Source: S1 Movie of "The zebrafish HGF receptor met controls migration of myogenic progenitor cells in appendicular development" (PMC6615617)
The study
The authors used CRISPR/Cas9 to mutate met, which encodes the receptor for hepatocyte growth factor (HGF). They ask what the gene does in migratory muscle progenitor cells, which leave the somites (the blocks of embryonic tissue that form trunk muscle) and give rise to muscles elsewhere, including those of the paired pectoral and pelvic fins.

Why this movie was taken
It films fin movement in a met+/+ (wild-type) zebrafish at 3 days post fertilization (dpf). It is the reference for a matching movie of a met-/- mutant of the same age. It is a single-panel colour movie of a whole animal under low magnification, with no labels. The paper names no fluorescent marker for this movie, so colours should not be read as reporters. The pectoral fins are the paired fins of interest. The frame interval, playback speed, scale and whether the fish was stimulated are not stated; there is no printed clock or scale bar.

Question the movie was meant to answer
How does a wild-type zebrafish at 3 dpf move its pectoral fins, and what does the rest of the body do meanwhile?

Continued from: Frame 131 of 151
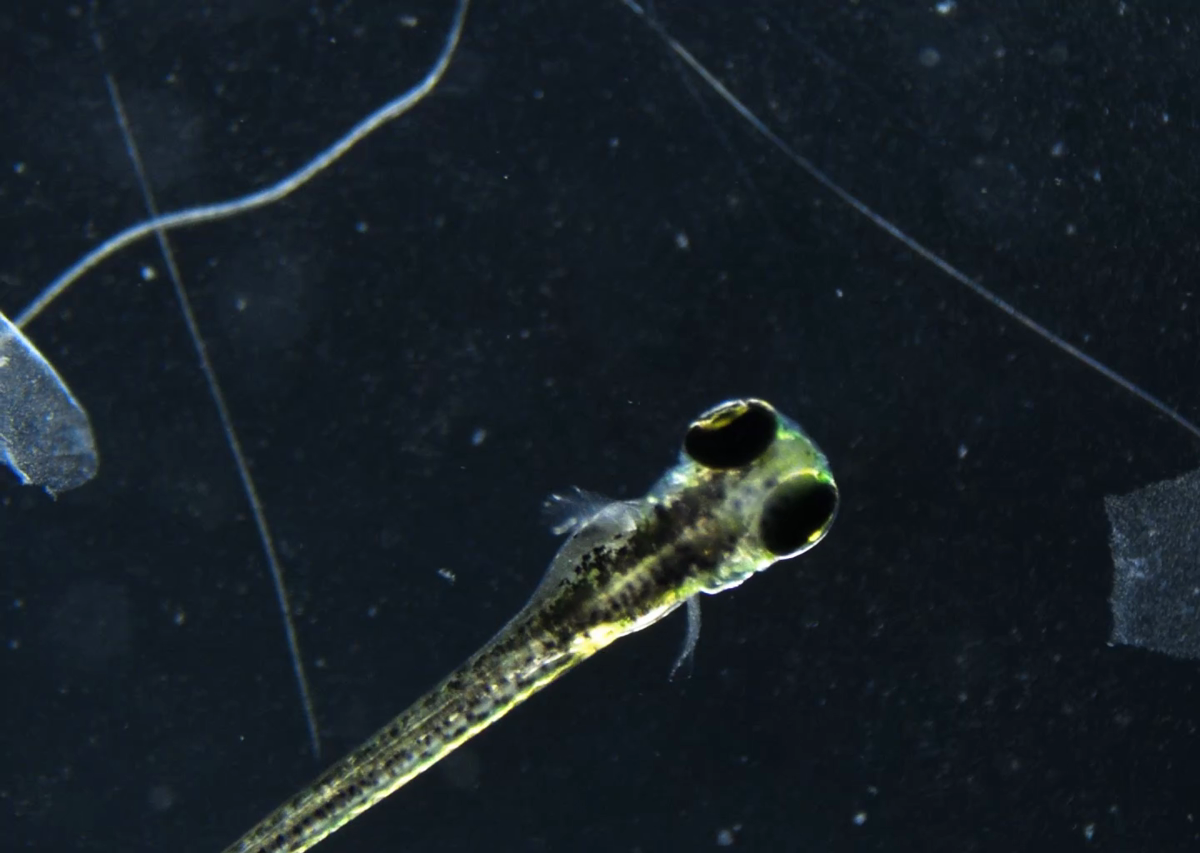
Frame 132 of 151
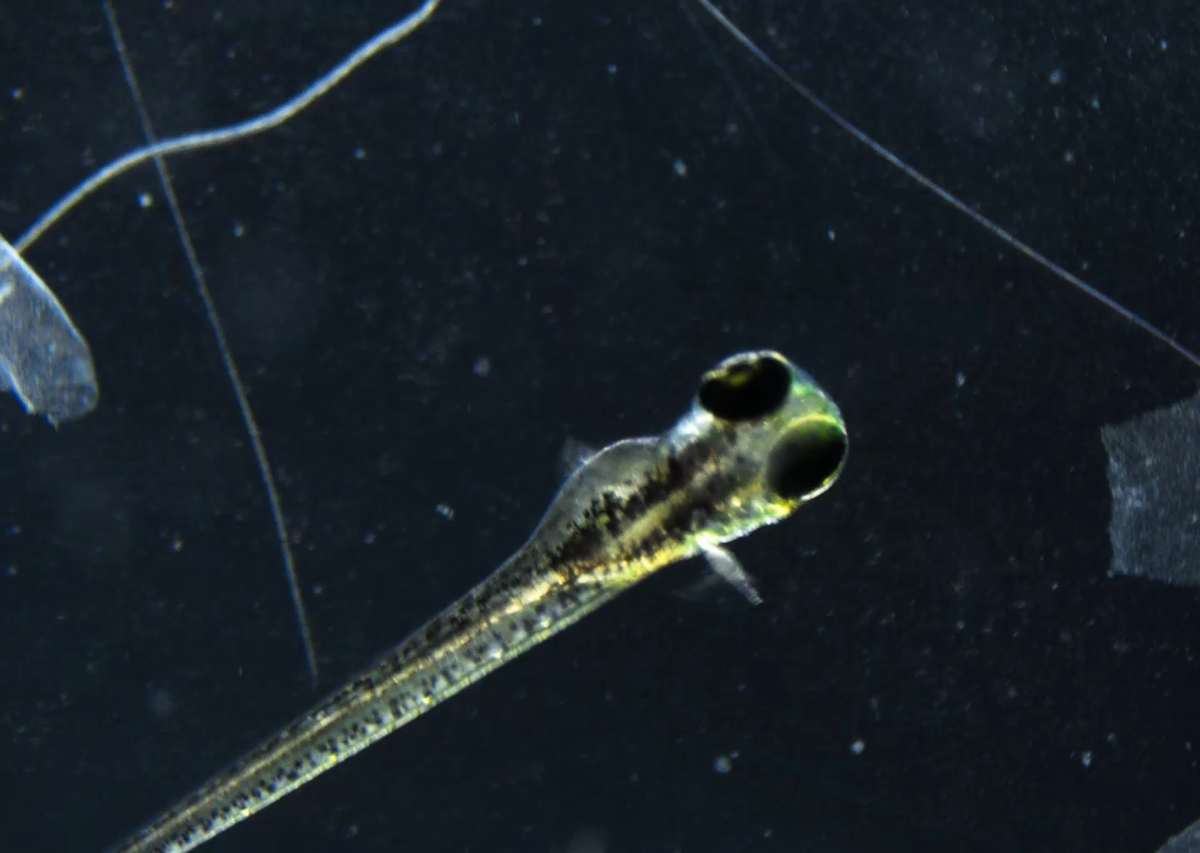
The larva's fin muscles are active again, but the start of this bout is not on film. The footage is probably discontinuous here: marks fixed to the dish jump by nearly an eye's length and the larva has rolled and turned a few degrees, yet nothing is blurred, although smaller dish movements at frames 22-26 smeared everything. The time between these two images is therefore unknown, and so is the true length of the pause.

After the gap the right fin is a straighter blade held almost perpendicular to the body, with a faint second fan behind it, so its abductors have probably swung it forward from its tailward resting curve. The left fin has lost its extended crinkled outline and lies as a small smudge behind the widest part of the yolk, probably swept tailward and partly hidden by the larva's roll. One fin forward while its partner is back fits left-right alternation, but one image cannot establish it.

The trunk is still straight, so the fins again work without a visible somite-driven bend. A movement of the dish during the gap may have triggered the bout through the inner ear, but spontaneous motor drive is equally possible.

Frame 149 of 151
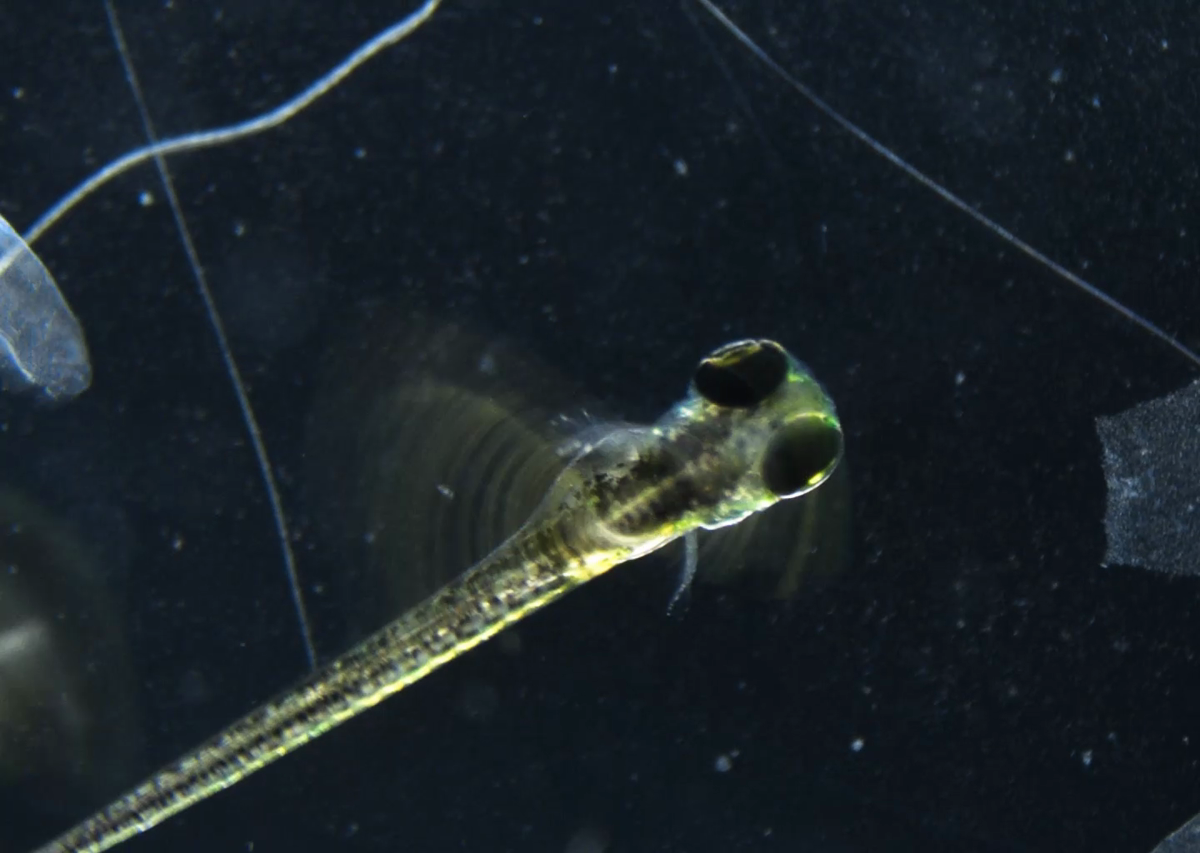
The larva finishes a second bout of fin beating, rests briefly, then begins a sudden turn. While flank melanophores stay sharp, both fins cycle. The right fin lies tailward around frame 139, forward at 141 and tailward again at 142; the left, partly hidden by the yolk, is a faint forward fan at 139, a blade swept tailward at 141 and a fan again at 142. One fin forward while its partner is back supports left-right alternation, although whole strokes are not resolved. Early in the bout the body rolls to show more of its left flank, then partly returns, with the trunk straight. By frame 144-145 both fins regain their resting poses, the left extended and crinkled, the right curved tailward.

From frame 146 a large out-of-focus object enters beside the tail and reaches closer by 149. It is probably a hand-held probe, though another animal is possible. At 149 the sharp resting body is overlaid by faint nested arcs in the body's own tint and striped like its rows of melanophores: they are its trails as it starts to move within the exposure. The trunk behind the yolk sweeps toward the left while the head swings right. The larva is probably starting an escape from touch or from water pushed ahead of the object, but contact would lie out of view.

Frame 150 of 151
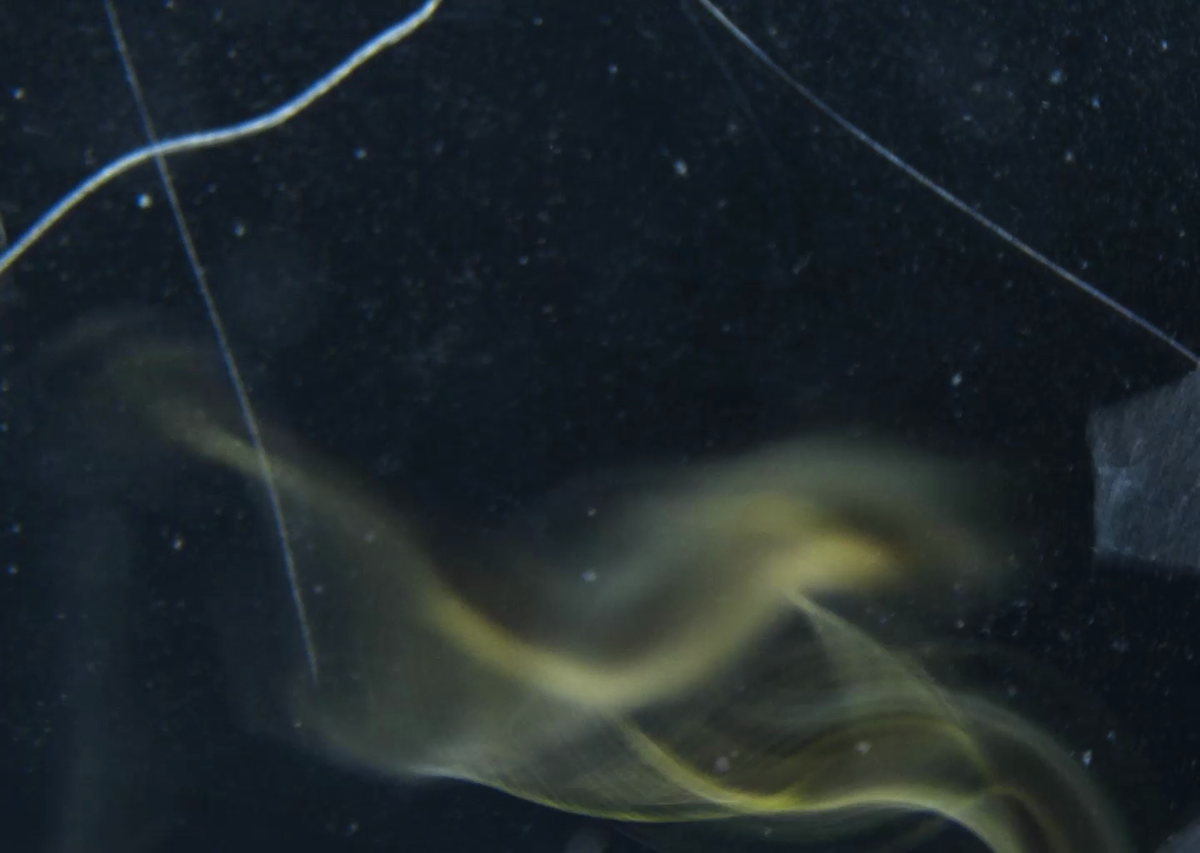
The larva bursts into vigorous trunk-driven movement, the first in this movie. In one frame step its sharp outline becomes sweeping, S-shaped smears, while fibres and most specks stay sharp and in place. The fish is therefore moving itself. Fast contractions of somite muscle, probably alternating between left and right, best explain the curved trails, although these record a path over the exposure and not a single body shape. Only the light membranous fragments shift, perhaps pushed by water the trunk displaces.

This is probably an escape, and the object that came in beside the tail over the preceding frames is the likely trigger. From other work, touch with a probe evokes a strong bend followed by a fast swim away (PMC3281131), through Mauthner cells or related hindbrain neurons depending on age and site of contact (PMC6449028). Contact itself is out of view, so water pushed by the object, or its sight, could have acted instead.

In other work, larvae hold their pectoral fins against the body during fast swimming (PMC4097112); blur hides them here. The earlier fin bouts with a straight trunk thus reflect selective motor drive, not a trunk unable to bend.

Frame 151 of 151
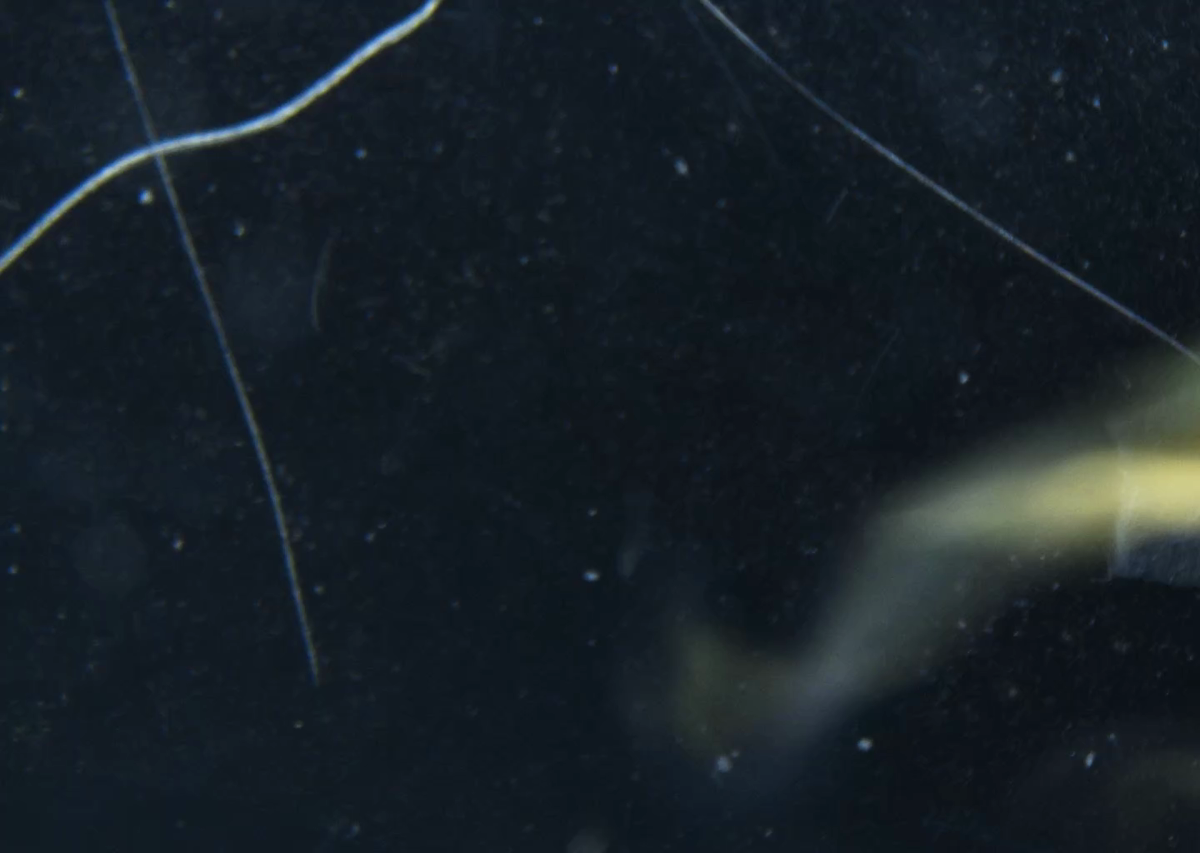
The larva propels itself out of view, so the trunk-driven burst continues as real locomotion. In one frame step most of its body crosses toward one edge of the field, away from the side where the object came in, leaving a bright, broad trail that is probably the yolk-bearing front half and a fainter, sharply kinked trail behind it. Fibres and most specks stay sharp and fixed, so neither a current nor a moved dish explains the travel; the small shift of the membranous fragment beside its path fits water displaced by the fish. Somite muscle is therefore probably producing strong thrust, although the kink may record a turn during the exposure and not a body bend.

An escape followed by fast swimming is now the best reading, and the direction away from the object supports it, but the moment of stimulation was not seen and the fins cannot be resolved. Across the movie, this wild-type larva beats its pectoral fins in bouts with a straight trunk, rests between them, and finally swims away using its trunk. A met mutant that swam well but whose fins moved weakly or not at all would point to a fin-specific defect.

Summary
In this wild-type larva, two motor outputs work separately: paired muscles move the pectoral fins, and somite muscle bends the trunk. From other work, the fin muscles descend from progenitors that migrate out of anterior somites, while trunk muscle forms in place; the movie shows function, not origin or Met activity.

The larva first lies on its side without a recognisable stroke, then is carried belly-first as the dish is pushed and returned (frames 21–29). Fin beating is visible from frame 25 and continues to about frame 50, while the body rocks and the visible trunk stays straight. A long pause follows (about 51–131), with both fins extended and changing appearance mainly as the body rolls. The footage probably skips between 131 and 132. A second bout is already under way at 132 and ends by 144–145. From frame 146 an out-of-focus object, probably a probe, enters beside the tail; at 149–150 the trunk drives a burst, probably an escape, and by 151 most of the body is leaving the field.

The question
The movie answers this partly. It clearly shows that a wild-type larva beats its pectoral fins in intermittent bouts while the visible trunk stays straight: frames 27, 38 and 44 show fans and blurred edges in the first bout, and 132–142 show the second. In the pause between them (frame 117), the fins are held out. Frames 150–151 show that the trunk can propel the fish.

By comparison, the one larva in the matching mutant movie shows no wide stroke fans: its fins rest extended, fold against the body for much of the movie with small flickers, and re-extend. One animal of each kind cannot settle the difference.

Beat rate and stroke amplitude stay unresolved, because strokes outrun the frames, the body rolls and no time scale is given. Several positions (47, 139, 141, 142) fit left-right alternation, as known from other work, but whole strokes are not resolved. The tail tip is usually out of view, and blur hides the fins during the final burst.

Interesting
1. The fins beat without clear forward progress (frames 38, 132–142). In other work, larval fins add little to thrust or to roll and yaw stability in slow swimming but stir water near the skin, and low oxygen increases fin-only bouts (PMC4097112). The dissociation from visible trunk bending is fairly certain; a respiratory role here is likely but untested. Dye tracking at varied oxygen levels could test it in this strain.

2. The first bout starts as the dish is pushed abruptly and reversed (21–28), whereas a slow, small dish movement at 92–96 and gentle rocking evoke no visible stroke. Abrupt acceleration sensed by the inner ear or lateral line might trigger beating. Confidence is low: this is one event, the start of the second bout is missing, and spontaneous drive is possible. Calibrated jolts, with and without hair-cell function, could test this.

3. Resting fins stay extended (frame 117), the left with a crinkled, almost frayed margin. The pose may reflect steady abductor tone or passive stiffness; the mutant also holds its fins out at first, which leaves passive stiffness open. The margin could be a folded or damaged fin fold. The pose is clear, its cause is not. Blocking neuromuscular transmission would test tone, and high-resolution imaging of more larvae would test damage.

